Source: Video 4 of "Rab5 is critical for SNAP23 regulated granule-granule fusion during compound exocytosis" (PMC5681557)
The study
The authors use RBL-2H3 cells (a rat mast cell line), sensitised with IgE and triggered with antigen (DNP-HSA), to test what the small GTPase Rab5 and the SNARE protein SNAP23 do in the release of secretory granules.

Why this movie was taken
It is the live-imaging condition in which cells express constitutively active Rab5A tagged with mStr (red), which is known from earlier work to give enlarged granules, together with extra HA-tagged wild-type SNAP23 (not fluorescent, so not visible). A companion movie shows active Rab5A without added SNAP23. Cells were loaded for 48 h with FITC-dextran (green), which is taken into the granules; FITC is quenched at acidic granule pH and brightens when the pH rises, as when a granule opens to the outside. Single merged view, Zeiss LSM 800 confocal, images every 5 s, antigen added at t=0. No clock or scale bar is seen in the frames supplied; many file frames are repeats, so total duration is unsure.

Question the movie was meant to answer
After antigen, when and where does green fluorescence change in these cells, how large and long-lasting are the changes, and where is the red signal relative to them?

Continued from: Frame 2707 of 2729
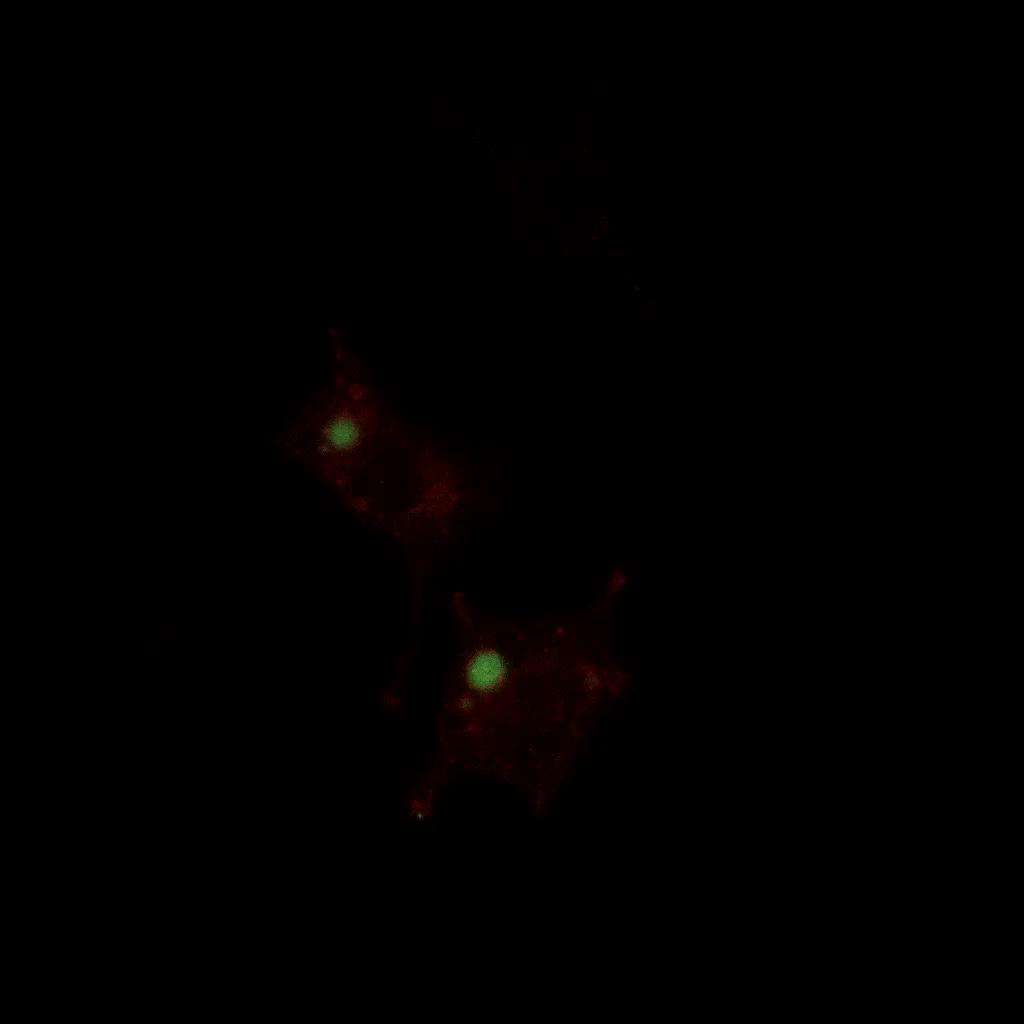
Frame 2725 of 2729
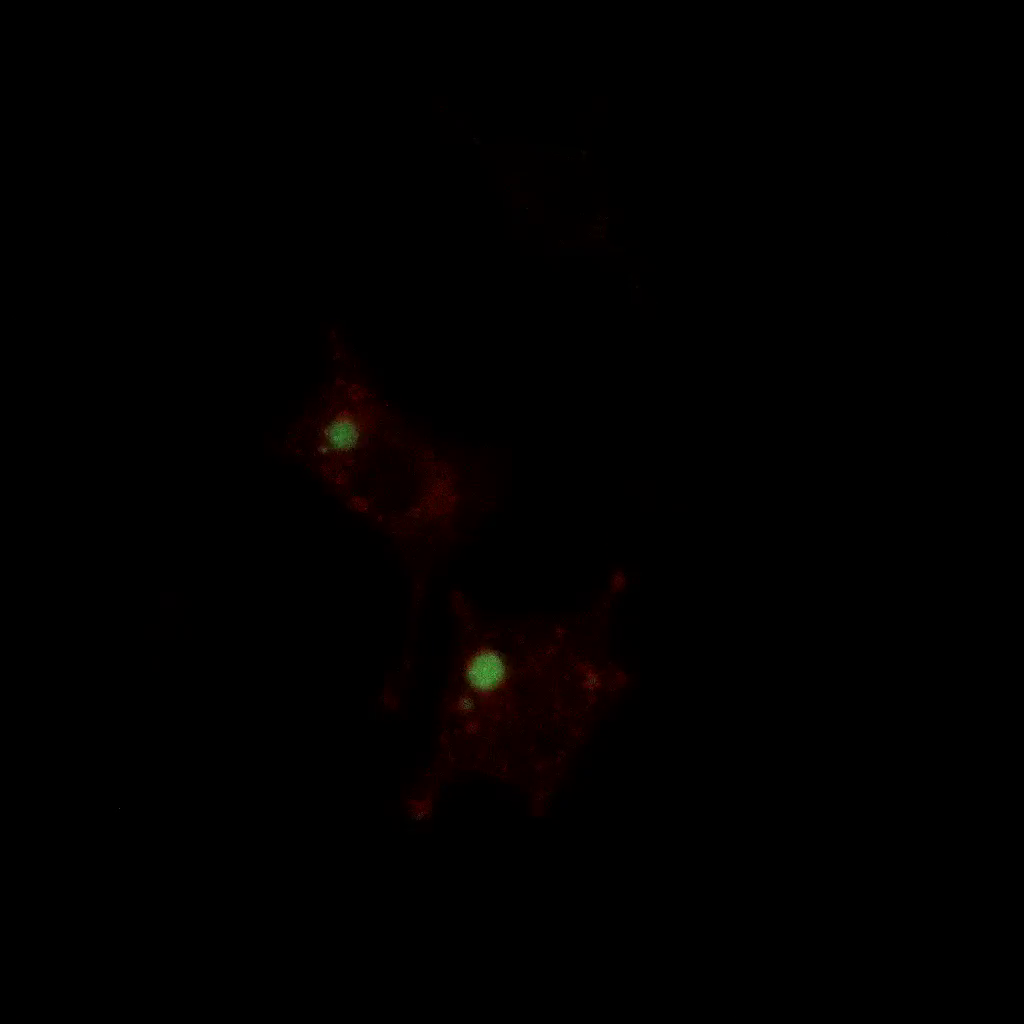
Neither mast cell visibly discharges a granule in these last moments; both hold their large compartments alkalinised and full of dextran. FITC dips slightly in both, then recovers together as the small neighbouring bodies and Rab5A puncta sharpen, while the lower cell's processes soften. This looks like the focal plane partly returning toward mid-cell, and it supports reading the preceding dimming as optical rather than as late release. The final brightening is equally shared, so it is not evidence of further alkalinisation.

The lower cell's small compartment still sits beside the large one as a separate lit body, so fusion between them remains unseen. The marginal site beside the nucleus in the upper cell shows no new flash.

The large compartments have therefore outlasted many brief marginal discharges without emptying. A narrow or resealed fusion pore could retain dextran this way, but so could failed acidification of a closed granule. With SNAP23 invisible and no comparison here, its contribution cannot be judged.

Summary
Mast-cell granules keep FITC-dextran dark by staying acidic; an opening to the outside should brighten it by letting protons escape. Both Rab5A-expressing cells start almost dark (frame 1). The upper cell then lights a large granule late in frames 31–235, followed by an adjacent one and one at its opposite tip by 343. Each fades, through dextran loss or reacidification. Later flashes return to an end site and, around twenty times between about 441 and 2660, to the margin beside the nucleus, growing weaker. The lower cell flashes briefly at its own margin (from 421; a second site within 799–1087).

A second behaviour develops more slowly. The lower cell's large, Rab5A-outlined compartment is faint at 343, about twice as bright by 697, and jumps and widens just before 1969. It returns near its former level by 2215, then stays filled to 2725. A Rab5A-ringed compartment in the upper cell also brightens by 697. Late in 1087–1429 it merges with a small FITC-filled neighbour, brightens further and persists. Compartments of this size fit Rab5A-driven granule enlargement. If each 5 s image is held for about six file frames, as the later repeats suggest, the movie lasts roughly 37 min; this is an estimate. Shared focus shifts (421, 799, 2707) mimic fading.

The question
The movie answers this largely. FITC rises from the first few hundred frames onward, at scattered single sites rather than across the cells. Marginal events are mostly small to medium and brief, although the first spans about a fifth of the upper cell's length (235). One large round compartment per cell instead stays bright, from about 697 to 2725. Rab5A borders these lasting compartments, weakly around 1087 when focus had slipped and clearly again later. Brief flashes lack a clear rim, although Rab5A sat on the first granule's site before it lit. Whether the lasting signals are open granules is unproven, because closed alkalinised ones would look the same. In the companion movie without added SNAP23, I saw clear flashes in only one of four Rab5A-expressing cells, at a few sites and without repeats. That fits more frequent reopening here, but with so few cells and uneven loading, SNAP23's effect cannot be judged.

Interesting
1. The large compartments lose acidity in stages yet keep their dextran (697, 1969, 2725). This could mean a narrow or reclosing pore, or failed proton pumping. I am confident of the retention, not the cause. Brief acidification of the medium should quench only open compartments; a membrane-impermeant dye in the medium should enter them, and bafilomycin would show what pump failure alone does.

2. The upper cell relights the same margin beside the nucleus (697–2707) with a body of nearly constant size. Recurrence is certain. One granule that repeatedly opens, closes and reacidifies while slowly losing dextran fits best, but same-sized newcomers are not excluded. Faster imaging with a granule-membrane marker and tagged SNAP23 could separate the two.

3. The upper cell's Rab5A-ringed compartment visibly absorbs a small neighbour (1087–1429), which may be a granule that had flashed at the end site. The merger is fairly certain, the neighbour's history is not. A photoactivated granule marker would trace it.

4. Rab5A-outlined compartments differ: one near the upper cell's nucleus stays free of FITC (1429–2707). It lies near the second granule to flash, so it might be an emptied one, or a still acidic or different organelle. Confidence is low; z-stacks with CD63 and a pH-insensitive dextran would help.

